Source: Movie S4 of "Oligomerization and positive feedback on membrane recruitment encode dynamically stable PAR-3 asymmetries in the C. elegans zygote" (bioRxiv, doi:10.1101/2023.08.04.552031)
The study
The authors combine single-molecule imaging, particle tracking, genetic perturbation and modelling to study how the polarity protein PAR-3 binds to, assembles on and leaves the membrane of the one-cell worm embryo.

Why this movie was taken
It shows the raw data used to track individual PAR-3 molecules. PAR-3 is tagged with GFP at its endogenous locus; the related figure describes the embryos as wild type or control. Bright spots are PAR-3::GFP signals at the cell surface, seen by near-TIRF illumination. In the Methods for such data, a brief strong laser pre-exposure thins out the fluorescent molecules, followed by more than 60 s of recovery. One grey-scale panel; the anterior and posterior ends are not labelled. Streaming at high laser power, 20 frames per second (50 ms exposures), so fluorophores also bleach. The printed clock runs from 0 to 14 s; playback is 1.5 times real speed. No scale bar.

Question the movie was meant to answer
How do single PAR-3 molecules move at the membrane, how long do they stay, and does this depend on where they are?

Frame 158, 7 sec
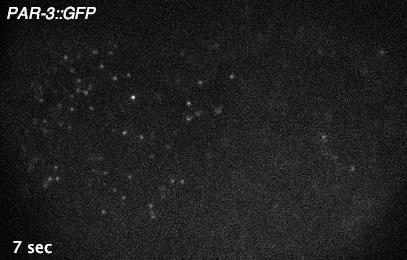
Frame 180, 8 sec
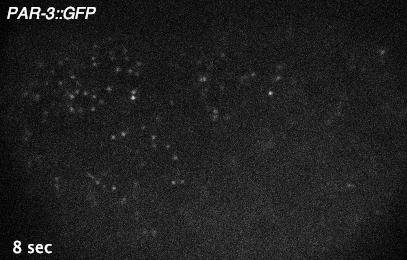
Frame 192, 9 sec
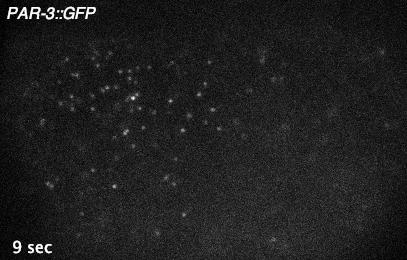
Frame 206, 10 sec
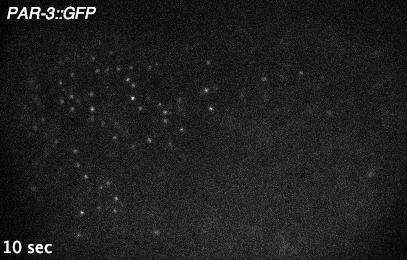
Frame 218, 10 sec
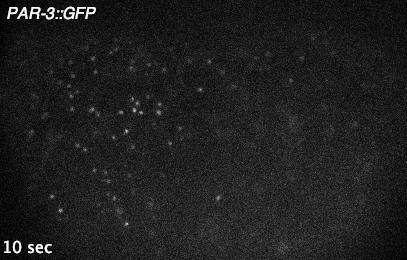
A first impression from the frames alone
One PAR-3 site stays occupied for over 6 s, ends brighter than it began, and lies in a column with a second lasting site. Frames: in every contact-sheet frame from about 158 to 291, a spot lies at nearly the same place, with at most a small jitter. It is modest for most of that time, becomes one of the brightest spots at about 274-291, and is no longer clear at that exact place at 300. A second spot just beside it, across the cell, is present in nearly all the same frames, though it shifts slightly after about 245. A third sometimes completes the column (about 223-257). The notes did not follow this site, and it outlasts their longest stay (about 5 s). A slower, slightly displaced spot at about 120-154 may be its forerunner. Knowledge: the laser is strong enough to bleach GFP, and pre-bleaching left most PAR-3 dark. Inference: one GFP could be unusually long-lived, but late brightening suits a mostly unseen oligomer that outlives its labels and gains new ones. If so, single-label stays would underestimate how long the assembly lasts. The column could reflect a membrane fold, a cortical filament, a favourable lipid patch or chance. Continuity between the sampled frames is not verified.

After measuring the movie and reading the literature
One PAR-3 spot lasts twelve seconds, briefly doubling
In one movie of one worm egg, one PAR-3 spot can be followed for about 12 seconds at roughly the brightness of one label, doubles for about a second, then fades in two steps; a second label joining a PAR-3 cluster would explain it, but so would two molecules lying side by side by chance.

PAR-3 is a scaffold that forms small oligomers on the front membrane of the one-cell worm embryo. In this movie most PAR-3 is bleached, so each spot is usually one surviving GFP on an assembly of unknown size.

Two tests went against the reader's explanation. Brightening in place is no commoner than chance: of 7 detected steps in 103 long tracks, only 2 are in place, against 1.6 expected, and one of the 2 is gradual. And stays of up to 9.85 s also occur in Movie S5, which the text cites for oligomerization-defective PAR-3. Two-colour and immobilized-GFP tests cannot be run here.

The observation itself holds, for 1 site in 1 embryo. The spot can be followed from about frame 52 to 298, about 12 s, with no empty gap in frames 52-293. The supposed forerunner is the same spot, which moved in short shifts before becoming still. Its brightness lies within the broad single-label range until frame 269, doubles at 269/270, returns to one unit at 294/295 and vanishes at 298/299. The spot left at frame 300 is a neighbour that arrived at about frame 276.

A second labelled PAR-3 joining the same assembly explains this, and I think it somewhat more likely than not, about even odds. Seen are the levels and steps; binding, the hidden oligomer and the way labels were lost are untested. The fitted centre shifted by 0.5 px as the spot doubled, which suits a second molecule about 1 px away and keeps chance overlap open. Such a landing has expectation 0.075 for this track, but the site was chosen because it brightened.

The long stay does not need an oligomer that outlives its labels. For 11 s there is one lasting label; replacement should give gaps or double levels. It is an outlier for a loss rate of about 1 per s, with 0.001-0.018 such tracks expected, and its cause is unknown.

The column has no support as a structure. The second site is real but shifts, the third member changes, and neighbour directions are not significantly aligned when each track is counted independently.

The source preprint, the nearest known work, already corrects stays for bleaching, estimates slow oligomer disassembly and shows individual oligomers regaining fluorescence. What is left as new is one individual trace consistent with that picture. To decide, compare label-gain rates at densely labelled oligomers and at random membrane in two colours, with immobilized GFP under the same laser.

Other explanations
1. One unusually durable GFP, no assembly outliving its labels needed. Simplest reading of the first 11 s. The loss rate here is 0.85-1.07 per s; from 149-220 tracks of at least 1 s, a single exponential predicts 0.001-0.018 tracks of at least 12 s. For: no gaps. Against: strong outlier, although it is the selected longest track and the tail is heavier than exponential.
2. Two unrelated PAR-3 molecules in one blur. Expected about 0.075 for this track, about 1.6 over all long tracks. For: the 0.5 px shift, and no excess of in-place steps. Not excluded.
3. A dark GFP switching on. Same trace expected; against: the centre shift.
4. Focus or membrane-height change. Against: sharp doubling, width about 1.3 px throughout, neighbour at (69,98) did not double.
5. Merging with the third spot. Against: that spot appears at about frame 276, after the step, and stays resolved.
6. Succession of passers. Against: no gap in frames 52-293.
7. Fold, filament or patch making the column. Per detection, near-neighbour directions lean across the cell (557 against 321 along); counted by independent tracks the lean is not significant (mean cos2theta -0.10, interval -0.30 to 0.11 at 16 px; all intervals in S4 include zero). Chance is enough; no marker was available to test a structure.

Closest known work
Nearest opened: PMC11383301 (the source preprint, opened by DOI). Same: slow oligomer disassembly, label recovery in persisting oligomers, bleaching-corrected stays. Left as new: only one individual 1-2-1-0 trace.
PMC10238861 (opened, passages): tracks PAR-3 clusters and single Halo-tagged molecules; notes that bleaching and tracking errors may shorten single-molecule stays and that long-lived subpopulations exist. Differs: no label gain at one site in the passages read.
PMC5563072 (opened, passages): PAR-3 clusters move with cortical flow; no single-label kinetics found there.
PMC3162019 (search snippet only): amyloid-beta oligomer binding and growth on live cells by single-molecule imaging; same kind of event, other protein.
PMC10257147 (search snippet only): thinning labels by bleaching to detect oligomers.

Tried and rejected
Repeated or spliced frames: none. Focus change: width steady, neighbour not doubled. Gaps filled by passers: no gap. Both labels lost together: rejected after separating the neighbour; losses at 294/295 and 298/299. Long stay as a mark of oligomers: weakened by S5. Excess of in-place brightening: raw 7 against 1.6, reduced to 2 by inspection, one of them gradual. A loose first detector gave 19 up and 15 down steps and was dropped because tracks drift onto neighbours. Tracked new appearances within 2 px were 0, but the 5 px peak filter makes that uninformative. Column alignment: per-detection lean lost when counting tracks. Not done: fitting bleaching steps in all tracks; comparing lasting sites in S3.

